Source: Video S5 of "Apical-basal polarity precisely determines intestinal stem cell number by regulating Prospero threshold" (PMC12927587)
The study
The authors use lineage tracing and ex vivo live imaging of the Drosophila pupal midgut to ask how cell polarity and the fate determinant Prospero (Pros) set the number of intestinal stem cells. Miranda (Mira) is an adaptor protein that binds Pros.

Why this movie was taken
It is one of a series filming successive stages of the lineage after mira RNAi driven by the progenitor driver esg-Gal4 with tub-Gal80ts; this one probably starts at about 47 h after pupal formation at 30°C. Red is myristoylated tdTomato outlining esg-lineage cells; green is Pros:GFP, a knock-in GFP tag on endogenous Pros. Left panel: red and green merged; right panel: green only. Guts were dissected whole and embedded in gelatin medium; confocal z-stacks (8–12 µm, 2 µm steps) were taken every 60 s at 25°C. The printed clock runs from 0 to about 1 h 20 min. Scale bar 10 µm.

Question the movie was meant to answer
When Mira is depleted, how do the level and distribution of Pros:GFP in the cells of this lineage behave over time, including through any division?

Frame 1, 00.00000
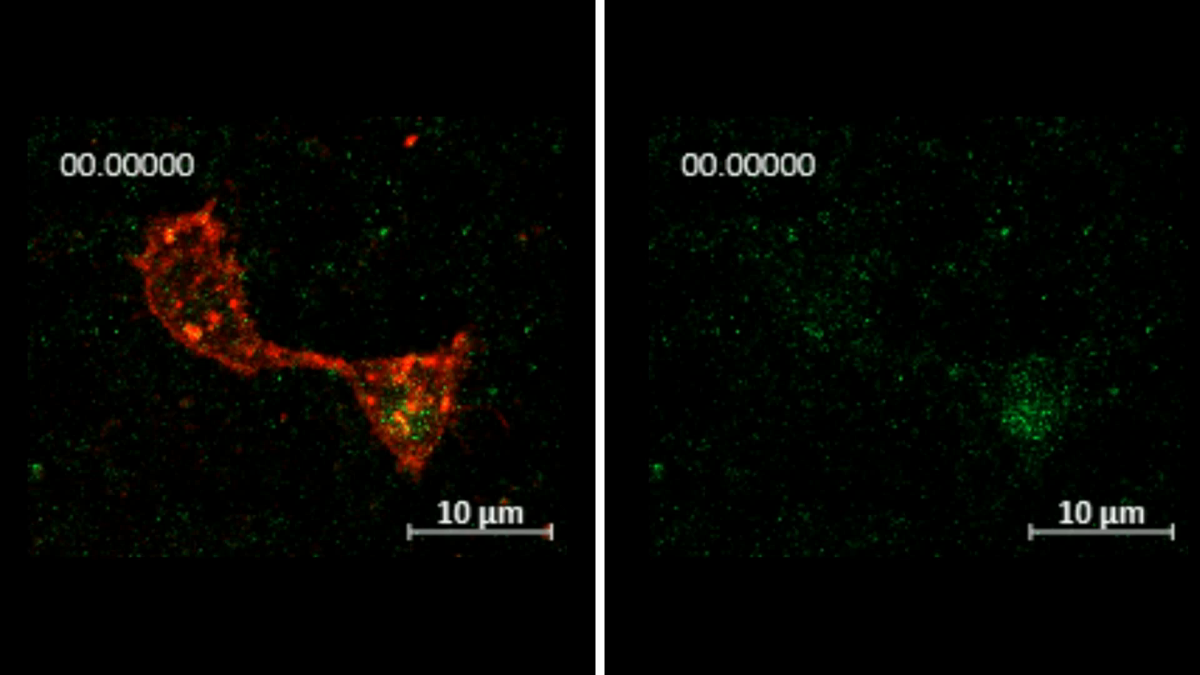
The Drosophila pupal midgut is setting aside its adult stem cells. In published work, a pupal intestinal stem cell (pISC) divides asymmetrically into an apical daughter that keeps stem cell fate, with help from Notch signalling, and a basal daughter that accumulates Pros and becomes an enteroendocrine mother cell, which then divides symmetrically (PMC10701448). Pros is a homeodomain transcription factor, and Mira can tether it to the cortex during mitosis so that one daughter inherits it. RNAi in esg-positive progenitors depletes this adaptor, testing whether Pros can still be retained, partitioned and built up to a level that commits a cell to enteroendocrine fate.

The pair here already differs in Pros. The compact, triangular cell holds weak, diffuse Pros:GFP over its middle, probably in the nucleus, with no cortical crescent. Its elongated partner is barely above background. Myristoylated tdTomato shows irregular outlines, short protrusions and internal puncta, probably endocytic vesicles, so both cells look interphase rather than rounded for mitosis. A thin membrane strand joins them. They are probably sisters, with the strand either a remnant of division or a cellular process; one frame cannot tell. Their apical–basal order and lineage stage are also unclear in this view.

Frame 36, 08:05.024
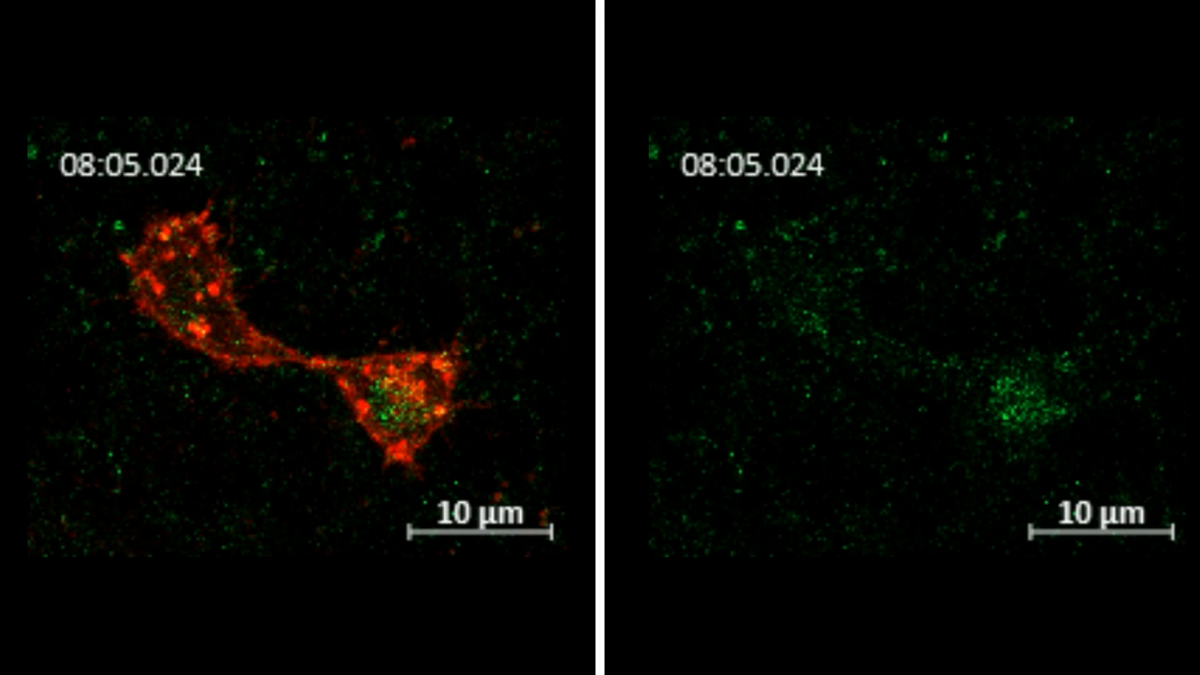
Both cells stay in interphase, and the Pros difference between them holds. Over eight minutes the compact cell keeps its diffuse central Pros:GFP, with only frame-to-frame flicker and no cortical crescent, while its partner stays near background. The Pros pool is therefore steady on this timescale. That says little about Mira: its depletion began before filming, so any earlier effect on Pros level would not show, its known tethering role is in mitosis, and interphase Pros is normally nuclear anyway.

The membranes are more active. The elongated cell pushes its body into the connecting strand, turning much of an even thread into a tapering cone within the first few minutes and leaving a narrow neck beside the compact cell. Such remodelling, probably driven by cortical actin and myosin, suggests that at least part of the strand is a living cell process, though a division remnant could still lie within it. Puncta shift between frames, consistent with vesicle traffic, and short protrusions extend and retract. Neither cell rounds up.

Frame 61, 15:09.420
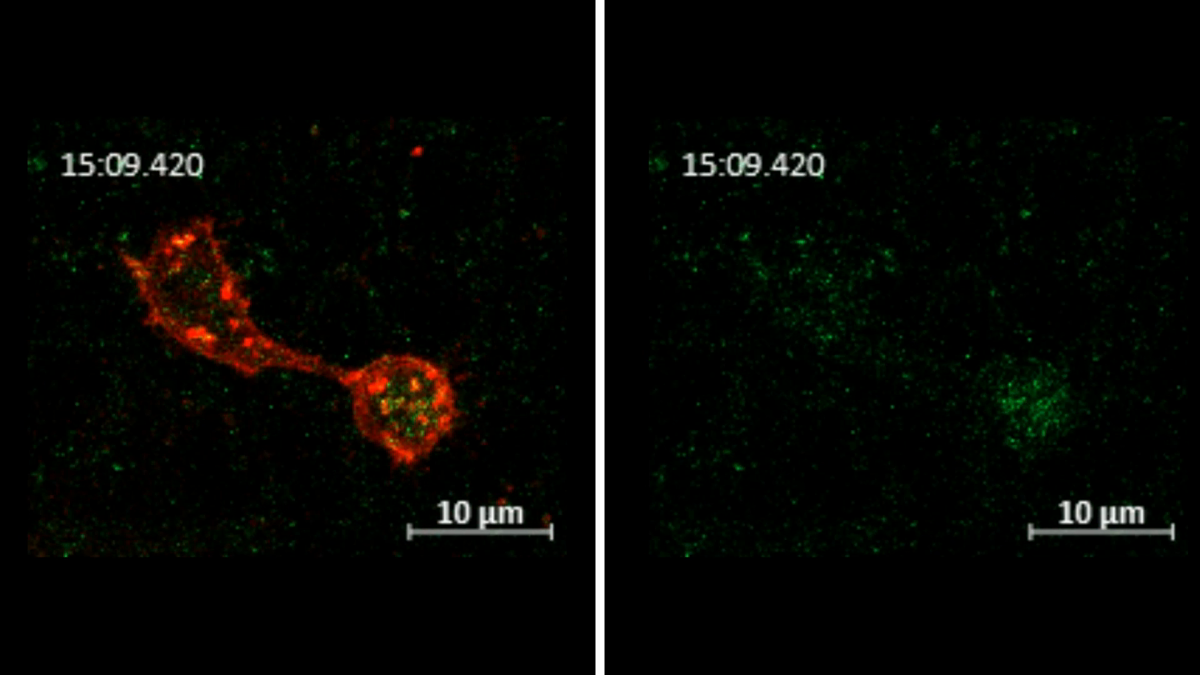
The compact, Pros-positive cell is probably entering mitosis. It stays triangular until about 10 min, its corners draw in by 12 min, and by 15 min it is nearly spherical, about 7 µm across, with only a small residual point and the strand to its partner still attached. In other dividing cells, such rounding comes from a stiffening actomyosin cortex, loosened adhesion and osmotic swelling.

Pros:GFP has not yet followed. Its central concentration is as strong at 15 min as at the start, about three times the level near the cell edge, apart from flicker. The nuclear envelope is therefore probably still intact, so the cell is rounding in prophase, before its nuclear Pros mixes with cytoplasm. Without a chromosome marker, simple contraction also remains possible. The cortex carries no Pros crescent, but with Pros still central this does not test Mira tethering.

The elongated partner stays in interphase, Pros-poor and still extending short protrusions, so the two cells are not cycling in synchrony.

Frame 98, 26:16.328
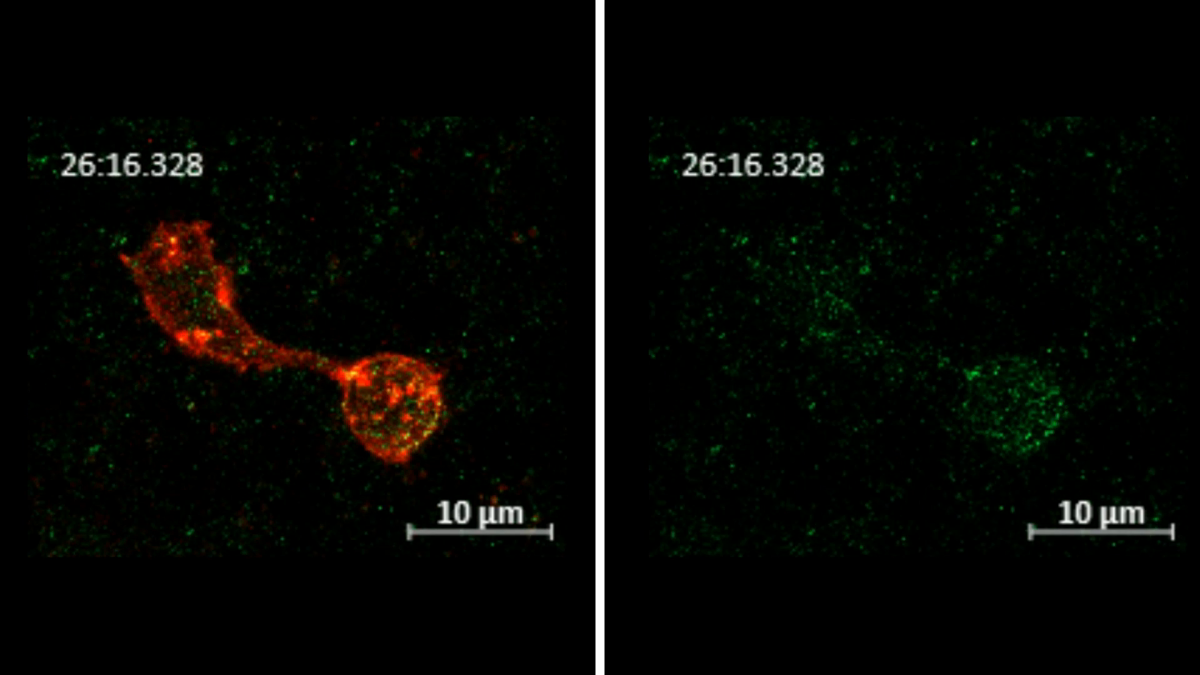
The compact cell now looks committed to mitosis but has not divided. It holds its rounded shape for more than ten minutes, as expected from prometaphase to metaphase, with no elongation or furrow.

Pros:GFP gives the clearest sign. The central concentration is still full at 17 min, falls over the next three minutes while the edge brightens, and by 21 min the signal is nearly even from centre to edge. The total changes little, so nuclear Pros has probably mixed into the cytoplasm as the nuclear envelope broke down between 17 and 20 min.

From about 23 min the cortex farthest from the strand carries more Pros than the opposite side, by roughly 1.6 to 1.9 times, in every frame to 26 min. Membrane signal is not higher there, so this is probably not just more membrane or bleed-through. Residual Mira or another anchor could hold it, while much of the Pros stays diffuse; cytoplasm displaced by the spindle remains possible. The arc is weak and granular rather than a solid crescent.

The strand persists, and the elongated partner stays in interphase and Pros-poor.

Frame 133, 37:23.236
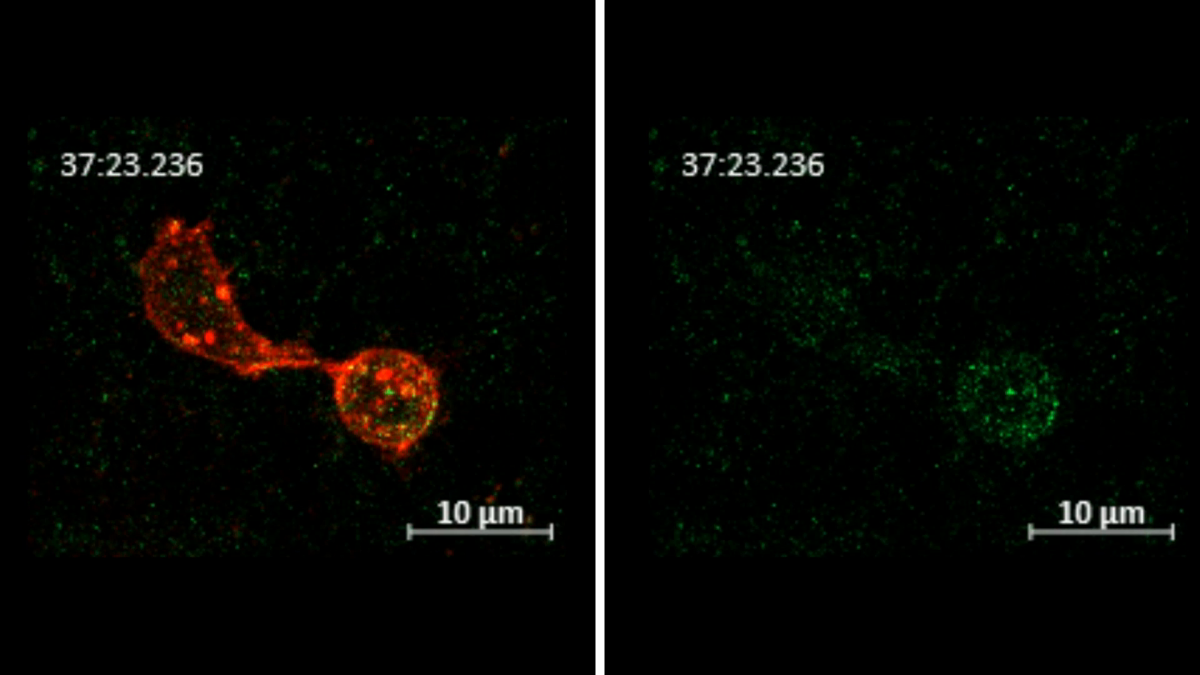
The compact cell is probably held in prometaphase or metaphase: it stays rounded for another eleven minutes without elongating or furrowing. If the nuclear envelope broke down at 17 to 20 min, the cell has gone about 17 to 20 min without visible anaphase. The spindle checkpoint may still be waiting for chromosomes to attach. Other films from this study show mitoses of about 14 min to well over 30 min ex vivo, so this wait is not evidence of a Mira effect.

Pros:GFP stays spread through the cell with no overall loss, but the cell is now persistently polarised. The cortex far from the strand holds about 1.4 to 2.2 times as much Pros as the opposite side in every frame, and at 27 to 32 min it appears as a thin, broken arc. This is weaker than the three- to fourfold crescents in two other films of the study, and much Pros remains diffuse. Partial tethering by residual Mira fits, as would a Mira-independent anchor. The centre is about as bright as the rest of the cell.

The elongated partner remains in interphase with faint Pros, its tapering base still reaching toward the dividing cell. The strand thins between about 29 and 32 min but is continuous again afterward, so there is no evidence of separation.

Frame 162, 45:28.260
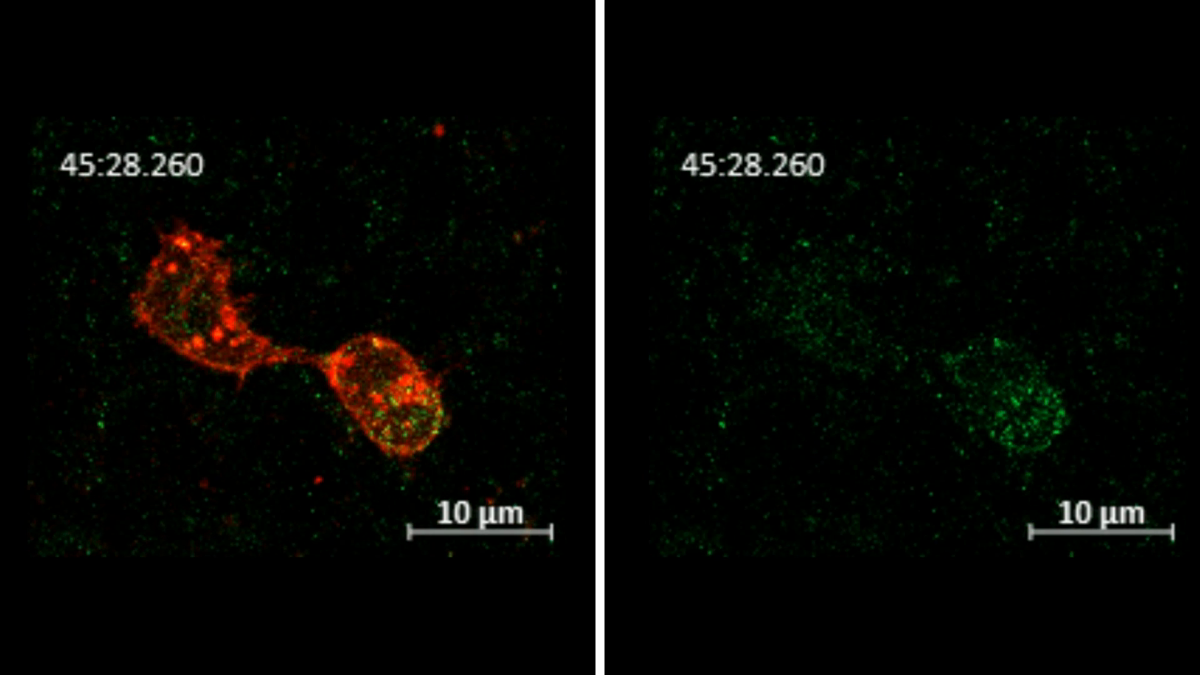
The compact cell is probably entering anaphase. It stays round through 43 min, is slightly oval at 44 min, and by 45 min has stretched clearly, with its far end pointing away from the strand. Spindle elongation and relaxation of the polar cortex commonly drive such a change. No furrow is visible yet, so chromosome separation remains an inference. Counting from the probable nuclear envelope breakdown, the cell took roughly 24 to 28 min to reach this point, so the wait was not a permanent arrest.

Pros:GFP polarity persists up to this point, with the far cortex two to three times brighter than the opposite side from 40 to 44 min. As the cell stretches, the half farthest from the strand holds about twice the Pros of the other half, spread as grains through that half as well as along its margin. Residual Mira or a Mira-independent bias could produce this. A tilted cell with more volume in the imaged planes is less likely, because the two halves are similar in area and the membrane is not brighter on that side. If a furrow cuts across the long axis, the daughters should inherit unequal Pros.

The elongated partner stays in interphase with faint Pros. Its tapering base draws back, leaving a longer, narrow strand that still joins the cells.

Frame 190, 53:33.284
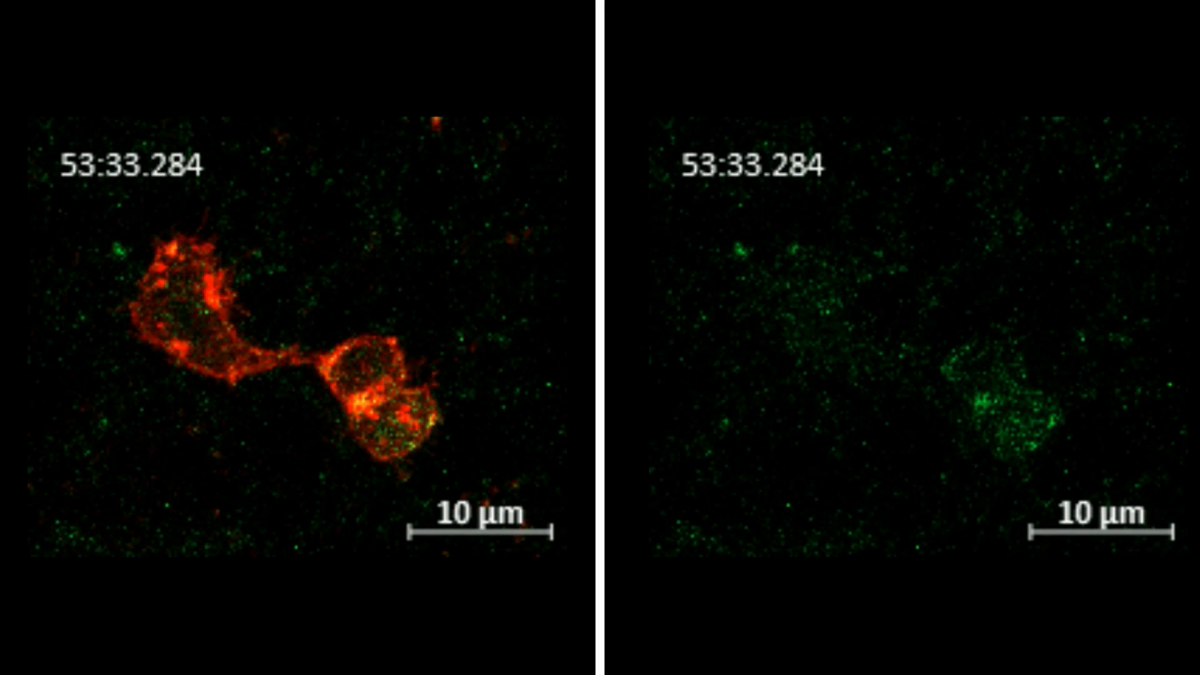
The compact cell has divided, confirming that the stretching at 45 min was anaphase. An actomyosin ring probably drives the furrow, which cuts across the long axis: a waist forms at 46 to 47 min, and two round daughters of similar size are distinct by 48 min. They stay rounded through about 51 min, then flatten together by 53 min as cortical tension probably relaxes and adhesion returns. Membrane collects at their contact, perhaps through vesicle delivery near the midbody; final abscission cannot be seen.

Pros:GFP is shared unequally. The daughter far from the strand forms from the Pros-enriched side and carries a Pros rim at 46 to 48 min. It holds a little over twice its sister's signal, and the sister lies only slightly above the Pros-poor partner. The bias therefore survives this degree of Mira depletion, through residual Mira or another mechanism. It holds through 53 min: a Pros patch appears at the membrane-rich contact, where overlap or bleed-through could add signal, but away from it the far daughter still has about twice as much. Neither daughter shows clear nuclear re-accumulation.

The near daughter keeps the strand; the elongated partner stays in interphase.

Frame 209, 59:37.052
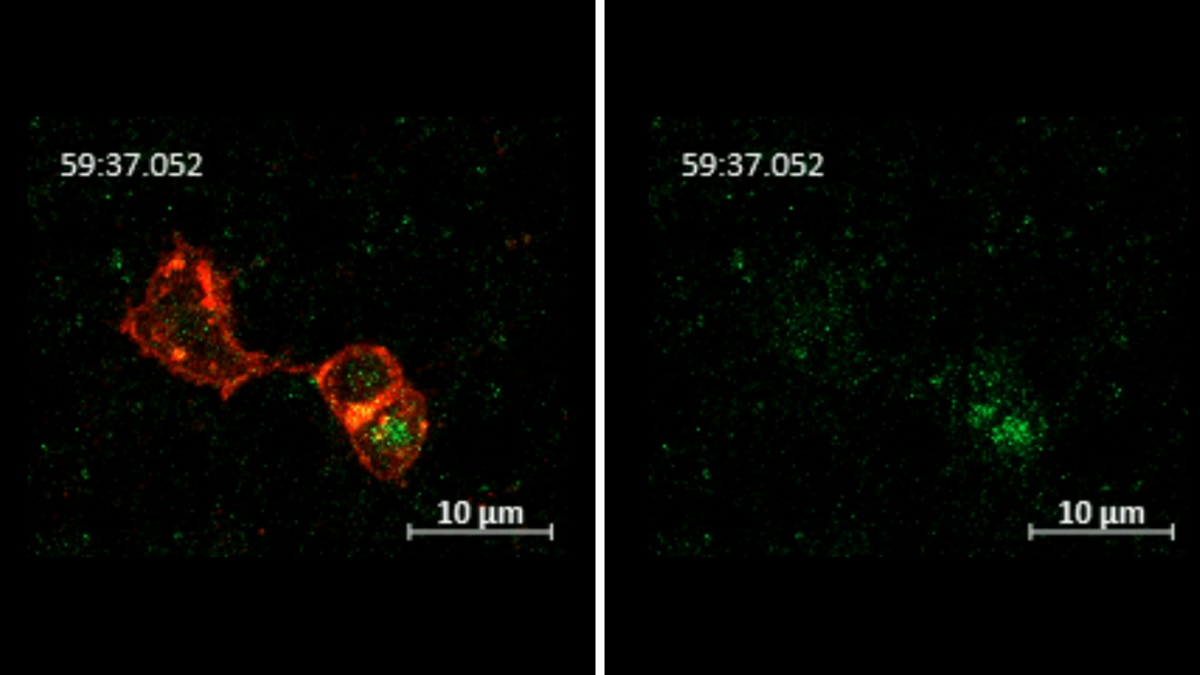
Both daughters are probably rebuilding interphase nuclei and importing Pros, but to unequal levels. In the far daughter, Pros:GFP is still scattered through the cell at 54 min, starts to gather centrally by 55 to 56 min and forms a compact, bright cluster by 57 to 59 min, while its margin dims. The near daughter gains only a faint central signal over the same period. This comes about 8 to 10 min after the two cells became distinct. Its speed, and the matching loss from the margin, suggest that existing Pros is being redistributed into re-formed nuclei, though new synthesis could add to it.

The unequal inheritance therefore carries over into the nuclei. Nuclear entry itself evidently tolerates this degree of Mira depletion. Whether the difference will give the daughters different fates is unknown.

A smaller Pros patch remains by the membrane-rich contact, possibly cytoplasmic Pros or signal bleed-through. The daughters stay pressed together, and the interphase partner keeps its strand to the near one.

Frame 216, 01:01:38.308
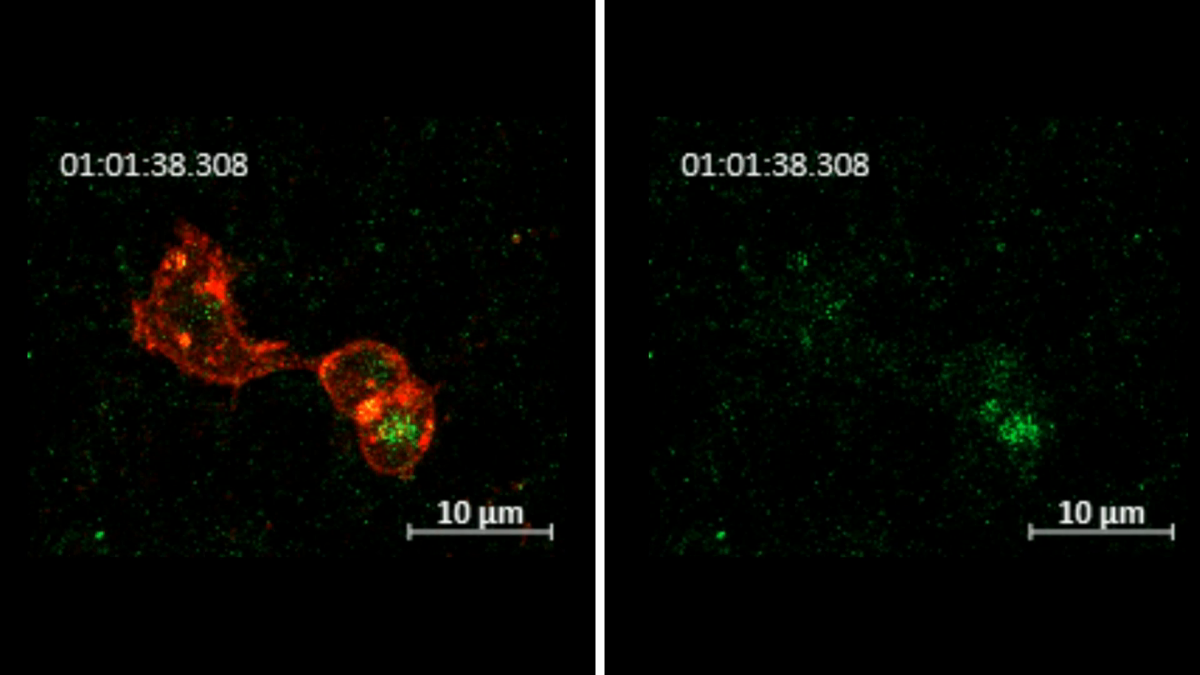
The daughters keep their unequal nuclear Pros while they remodel the membrane between them. In these two minutes Pros:GFP stays as one compact central cluster in the far daughter and remains faint and diffuse in its sister, with no change beyond flicker. Most nuclear re-entry has therefore probably slowed, and any rise from new synthesis is too slow to see here.

The contact loses its even band of membrane. By 61 min tdTomato is concentrated in a bright focus at one edge, with more membrane at the opposite edge, and the far daughter's pointed tip has rounded. Vesicle traffic or junction remodelling could do this, as could a slight rotation of the pair. The small Pros:GFP patch coincides with the membrane focus, which favours bleed-through or vesicular signal over a nuclear pool.

The interphase partner pushes its tapering base back along the strand, shortening the thin portion, so this process remains dynamic after its neighbour's division.

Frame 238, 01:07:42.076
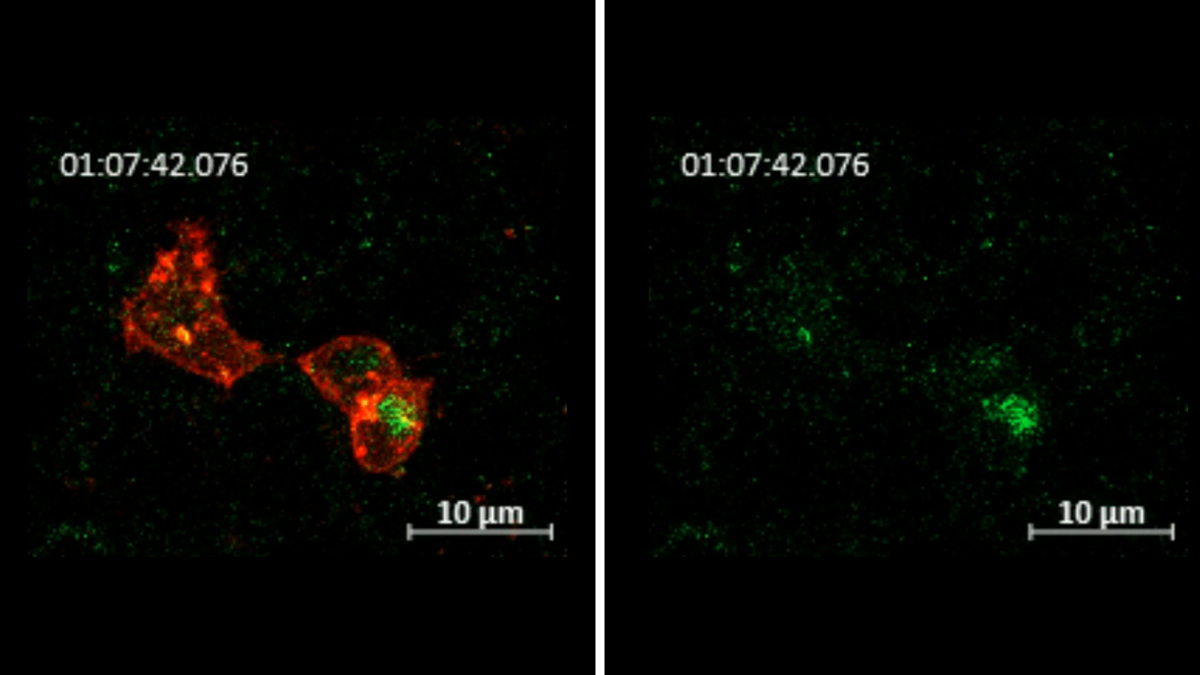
Both daughters are settling into interphase shapes with the Pros inequality intact. The far daughter's Pros:GFP stays concentrated in one cluster, which becomes slightly brighter, by roughly 15%, at about 64 min and then holds level. So small a step could be the last nuclear import, a change in focus or slight synthesis. From about 64 min the cluster lies nearer the sister contact, leaving the opposite end Pros-poor but containing membrane puncta. The nucleus has probably shifted within a lengthening cell, although rotation could look similar. The near daughter keeps only faint central Pros, so there is no sign of catch-up about 20 min after division. The separate Pros patch at the contact fades along with the membrane signal there, consistent with a minor pool or bleed-through.

The near daughter loses its roundness and draws out a point toward the strand, probably as its cortex softens and adhesion or tension returns. Meanwhile the partner's base blunts and the strand thins, until from about 64 min only faint, broken membrane remains, faintest at 67 min. It may be retracting or separating, but a very thin or out-of-plane link could persist.

